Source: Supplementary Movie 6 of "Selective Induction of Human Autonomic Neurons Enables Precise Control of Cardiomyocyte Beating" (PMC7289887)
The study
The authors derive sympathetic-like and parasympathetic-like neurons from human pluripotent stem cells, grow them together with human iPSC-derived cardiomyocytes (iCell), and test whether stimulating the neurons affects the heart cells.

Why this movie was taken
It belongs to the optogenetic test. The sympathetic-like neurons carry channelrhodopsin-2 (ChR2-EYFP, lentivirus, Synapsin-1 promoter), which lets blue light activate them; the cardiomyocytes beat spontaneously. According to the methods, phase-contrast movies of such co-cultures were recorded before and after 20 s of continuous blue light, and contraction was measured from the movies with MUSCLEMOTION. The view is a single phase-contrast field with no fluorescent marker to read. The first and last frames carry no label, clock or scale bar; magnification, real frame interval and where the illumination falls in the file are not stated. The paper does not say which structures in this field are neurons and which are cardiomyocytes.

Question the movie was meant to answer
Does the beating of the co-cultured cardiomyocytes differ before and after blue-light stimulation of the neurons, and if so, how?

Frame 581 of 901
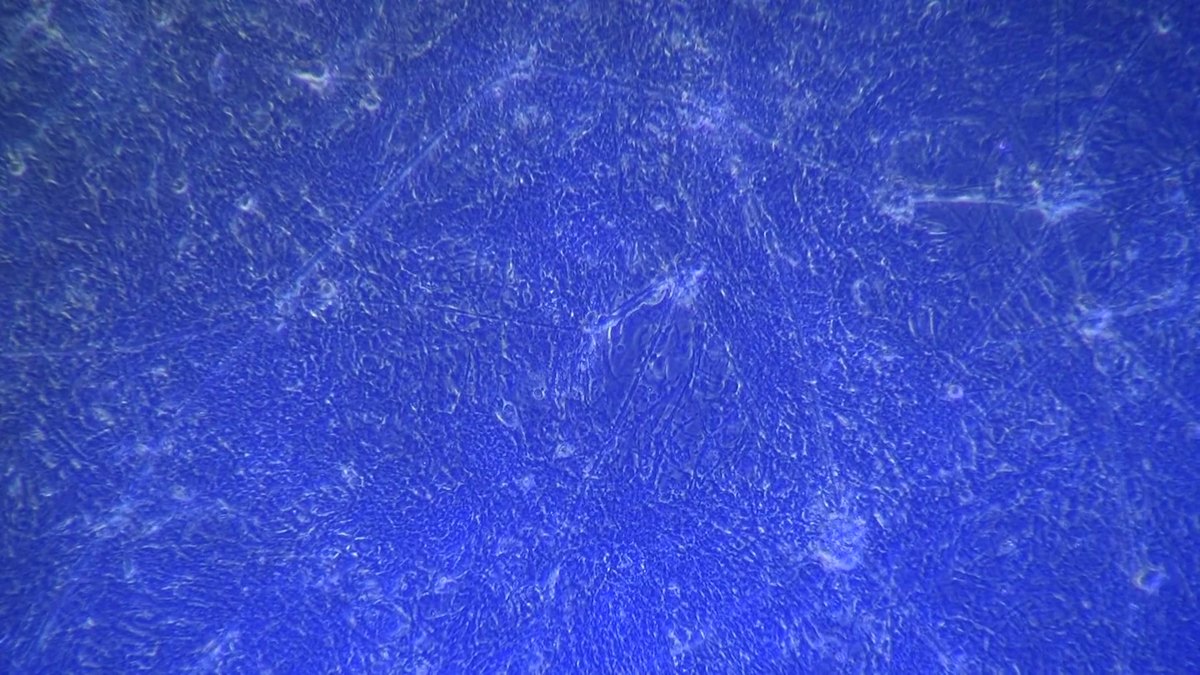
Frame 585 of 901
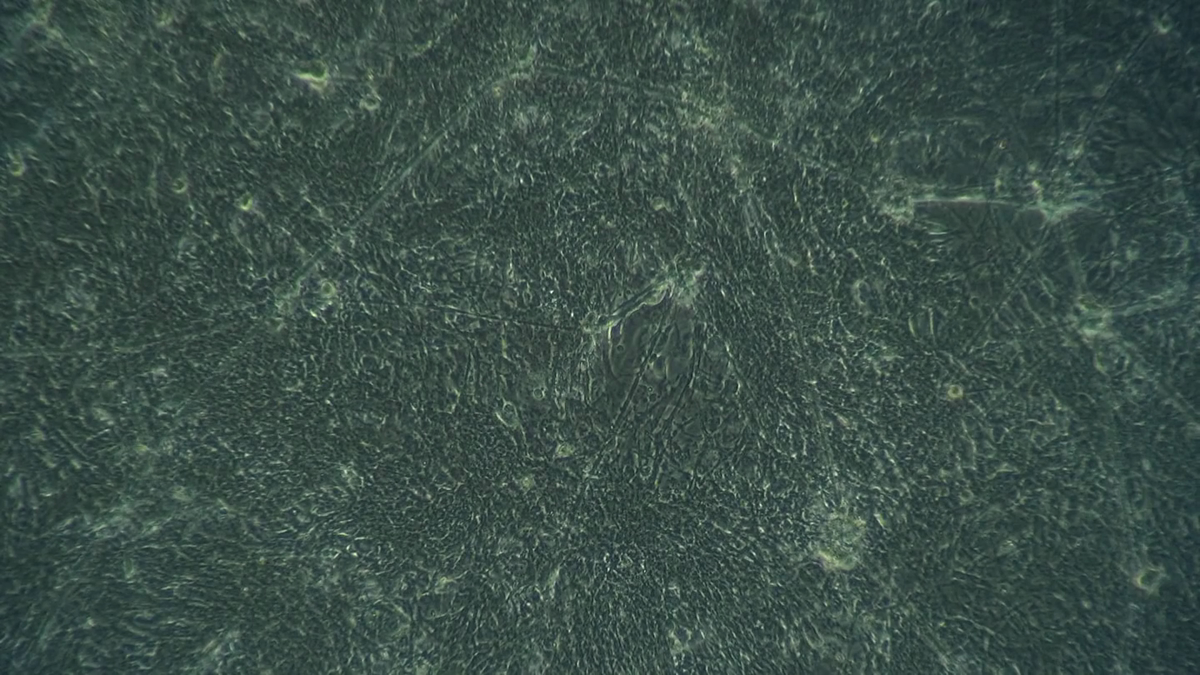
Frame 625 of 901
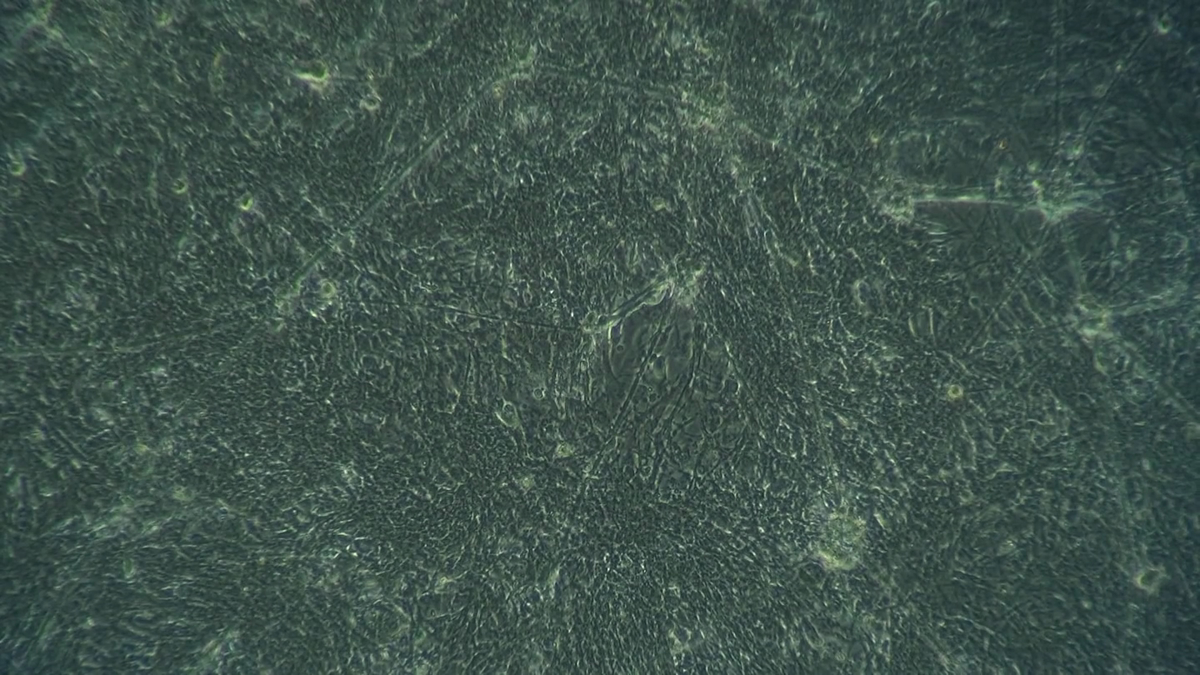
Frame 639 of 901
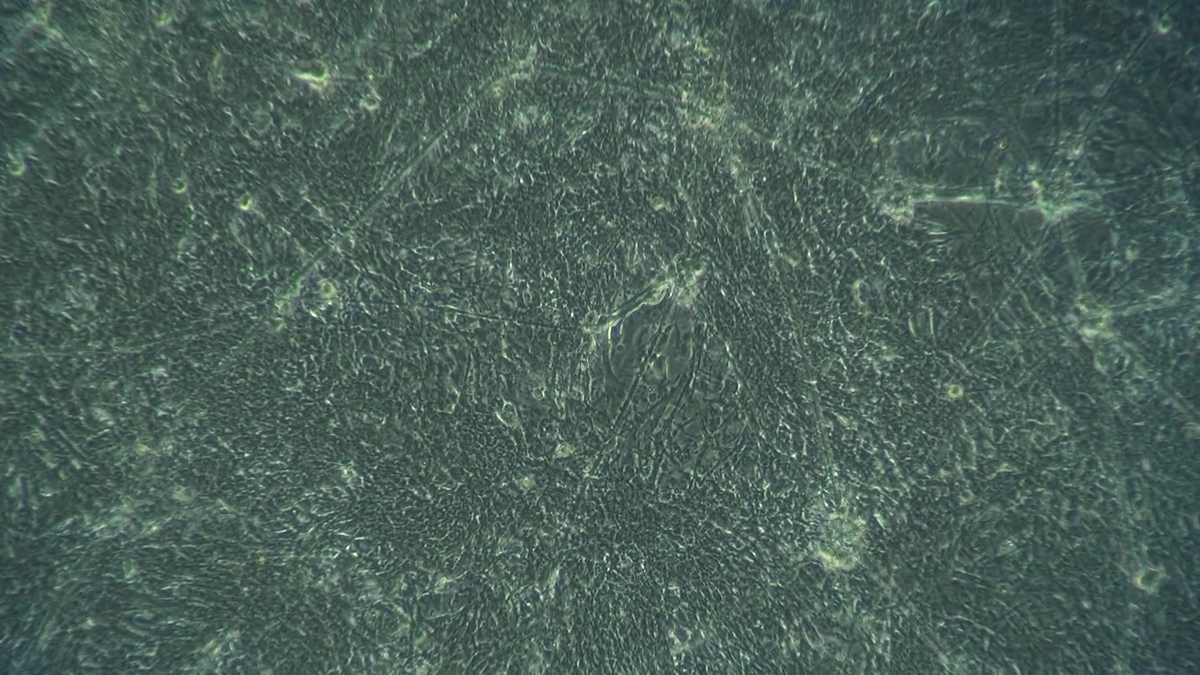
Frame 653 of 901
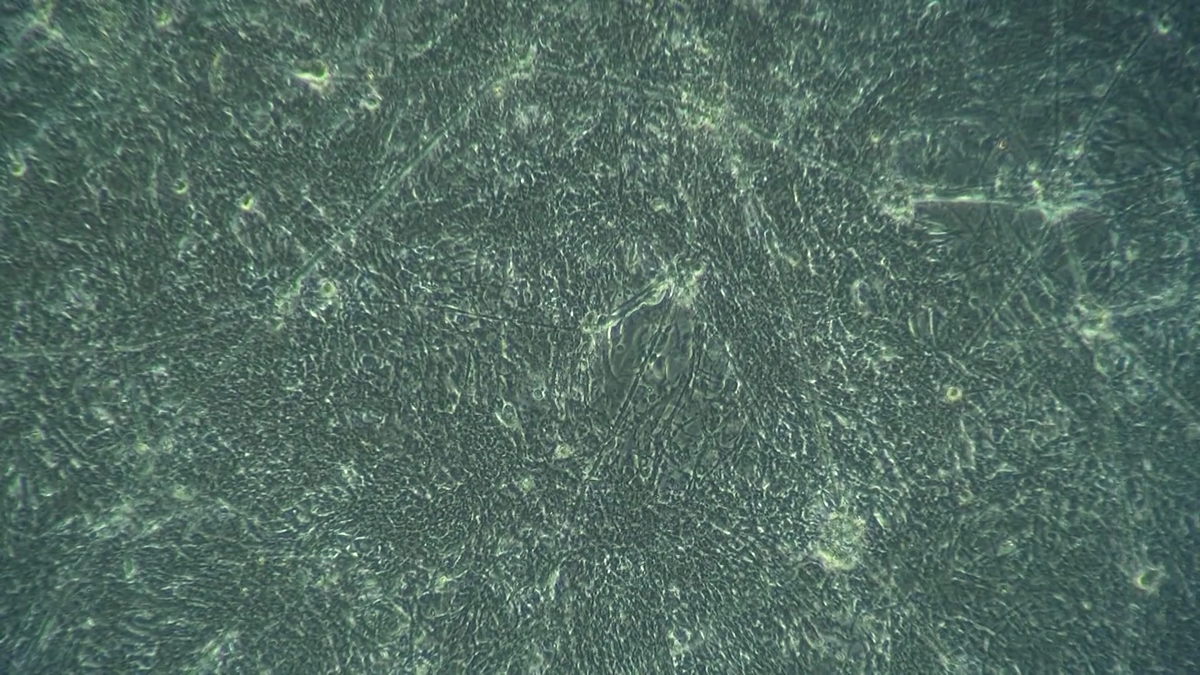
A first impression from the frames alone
Darkness delays the pacemaker below its own baseline, and the slowing decays over several beats. Seen: the last light beat starts near 567 to 568 and the light ends at 584. At the late-light rhythm the next beat was due near 592, and a step back to the resting rate predicts about 595, yet it starts near 612. Later intervals run about 40, 39, 37, 35 and 34 frames. Established knowledge: lingering noradrenaline or cAMP should leave the rate high, and simple cooling should bring it down to baseline without undershoot. Inference: an opposing process built up during the light and was unmasked at offset. Sodium-loaded outward pump current (overdrive suppression), a slow inhibitory transmitter, or a post-stimulus silence of neurons that normally supply tonic drive are candidates.

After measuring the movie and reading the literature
Heart sheet slows below baseline after light
In the one culture filmed, when blue light that had sped up a sheet of human heart cells was switched off, the next beat came late and the sheet beat more slowly than before the light for five to six intervals, as if a brake had built up while it was fast.

What is missing comes first: there is one light period in one culture, no replicate, and no pacing or drug test, so the cause of the slowing is untested. The slowing itself is plain. Before light the whole heart-cell sheet beats every 33.8 ± 0.7 frames and in blue light about every 22. The light ends near frame 584; the last light beat is at 567.7 and the next at 612.3, about 17 frames later than a return to the resting rate predicts. Intervals then run 40.4, 39.1, 39.1, 37.0, 35.1, 34.1 and 33.7. Six of eight, or five of the seven wholly in darkness, are longer than every baseline interval. All regions show it, both colour channels agree, no local beat hides in the pause, and beat width hardly changes, so a missed beat or altered camera timing does not explain it.

The reader inferred that an opposing process builds up in light and is exposed at its end. In form this is supported. The fast rate sags during the light. A model with one slow opposing variable, fitted only to beats before and during light, predicts that beating will be slow afterwards; a light drive that merely fades fits the sag equally well but predicts no slowing. The forecast is imperfect: it puts the longest interval one beat too late. And a brake loaded by beats fits exactly as well as one loaded by light, so the movie cannot name the brake.

I favour overdrive suppression, at even odds: heart cells driven fast gain sodium, and the pump's outward current then holds the pacemaker back. It is known after electrical pacing. Adaptation of the cAMP pathway is the strongest rival, because the paper reports a propranolol block and optical Gs signalling can be fast. Silence of tonically driving neurons is less likely, since the paper's own neuron recording shows only sparse firing outside light, though from one electrode without heart cells. Inhibitory co-transmission stays open. Heart cells without neurons also dip briefly after nicotine is applied.

The paper does not report the slowing. Figure 4f gives one 'after/before' ratio near 1.1 without a time course; here the rate is 1.51 times baseline in light and 0.89 after it, and the text does not say which window counts as 'after'.

Value: an ordinary kind of effect in a new setting, and a caution for before/after scoring. Pacing ChR2-free sheets at the lit rate would be the decisive test.

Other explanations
1. Adaptation of the beta-receptor/cAMP pathway overshooting at offset: 0.17. For: propranolol block in Fig. 4f; optical Gs signalling can act in about 300 ms and adapts under light. Against: that Gs rate peaked about 18 s after a brief pulse, here the rate peaks within about four light beats; passages read describe return to baseline, not below; beats do not shorten (5.5 to 5.8 frames).
2. Post-stimulus silence of neurons giving tonic drive: 0.08. For: co-cultures beat faster than heart cells alone (Supp. Fig. 4b). Against: the authors ascribe this to maturation; Fig. 2g shows only sparse firing of ChR2 neurons outside the light (one electrode, neurons alone); another co-culture found no resting effect.
3. Inhibitory co-transmission outlasting the light: 0.10. For: the paper finds neurons with both marker sets and discusses cholinergic conversion. Against: stimulating ChR2 parasympathetic-like neurons did little to beating, put down to few expressing cells. Untested here.
4. ChR2 desensitisation alone: <0.03 for the undershoot; it fits the sag in light equally well but predicts no slowing in darkness.
5. Heating/cooling or light toxicity: 0.05. Heart cells alone did not respond in Fig. 4f(i).
6. Camera, missed-beat or drift artefact: <0.02.
Rest: unrelated or unknown.
Separate question, what drives the speeding: transmitter, or direct depolarisation through ChR2 leak or coupling. The latter is fast and matches a 36% shorter cycle with ChR2 myofibroblasts (here 34%), but not the propranolol block. Either could precede the undershoot.

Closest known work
Nearest opened: PMC4332283 (passages read), overdrive suppression in guinea-pig ventricle. Same: recovery cycle lengthens after faster driving; Na/K pump cited as cause. Differs: electrical pacing, whole heart. Left as new: the same form of undershoot, with multi-beat recovery, after optogenetic neuron stimulation in a human neuron-heart co-culture, seen once.
PMC7904933 (passages read): ChR2 myofibroblasts on rat heart cells; continuous blue light shortens cycle by 36% and the extra beating stops with the light; no undershoot in passages read.
PMC6426906 (passages read): optical Gs stimulation, fast rise, adaptation, return to baseline; no undershoot in passages read.
PMC7363704 (passages read) and PMC13464303 (passages read): sympathetic neuron-heart co-cultures, mainly nicotine; the first reports return to baseline.
PMC8721037, PMC10730631 (passages read): optical Gi; sustained-light block.
PMC8973792 and PMC4758921: opened, searched words not found. PMC8178324: abstract only. PMC3727310: could not be opened.

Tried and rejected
Rejected: missed or local beat in the pause; frame-interval change from auto-exposure; blue-channel artefact; slowing in one region only; plain on-off drive and desensitisation alone; repeated frames (smallest kept-frame differences are non-zero).
Undecided: move of the beat's starting site. Delay maps look grossly alike, but before and light correlate only 0.59 although each is internally repeatable (0.99, 0.94), so a small shift is possible; delays are mostly under 1.5 frames with sampling every 2 frames, and the before/after correlation failed on a missing block.
Not separable: loading by beats versus by light (identical fits). The signal's resting level rises under light and drops with it, and was not read as tension.

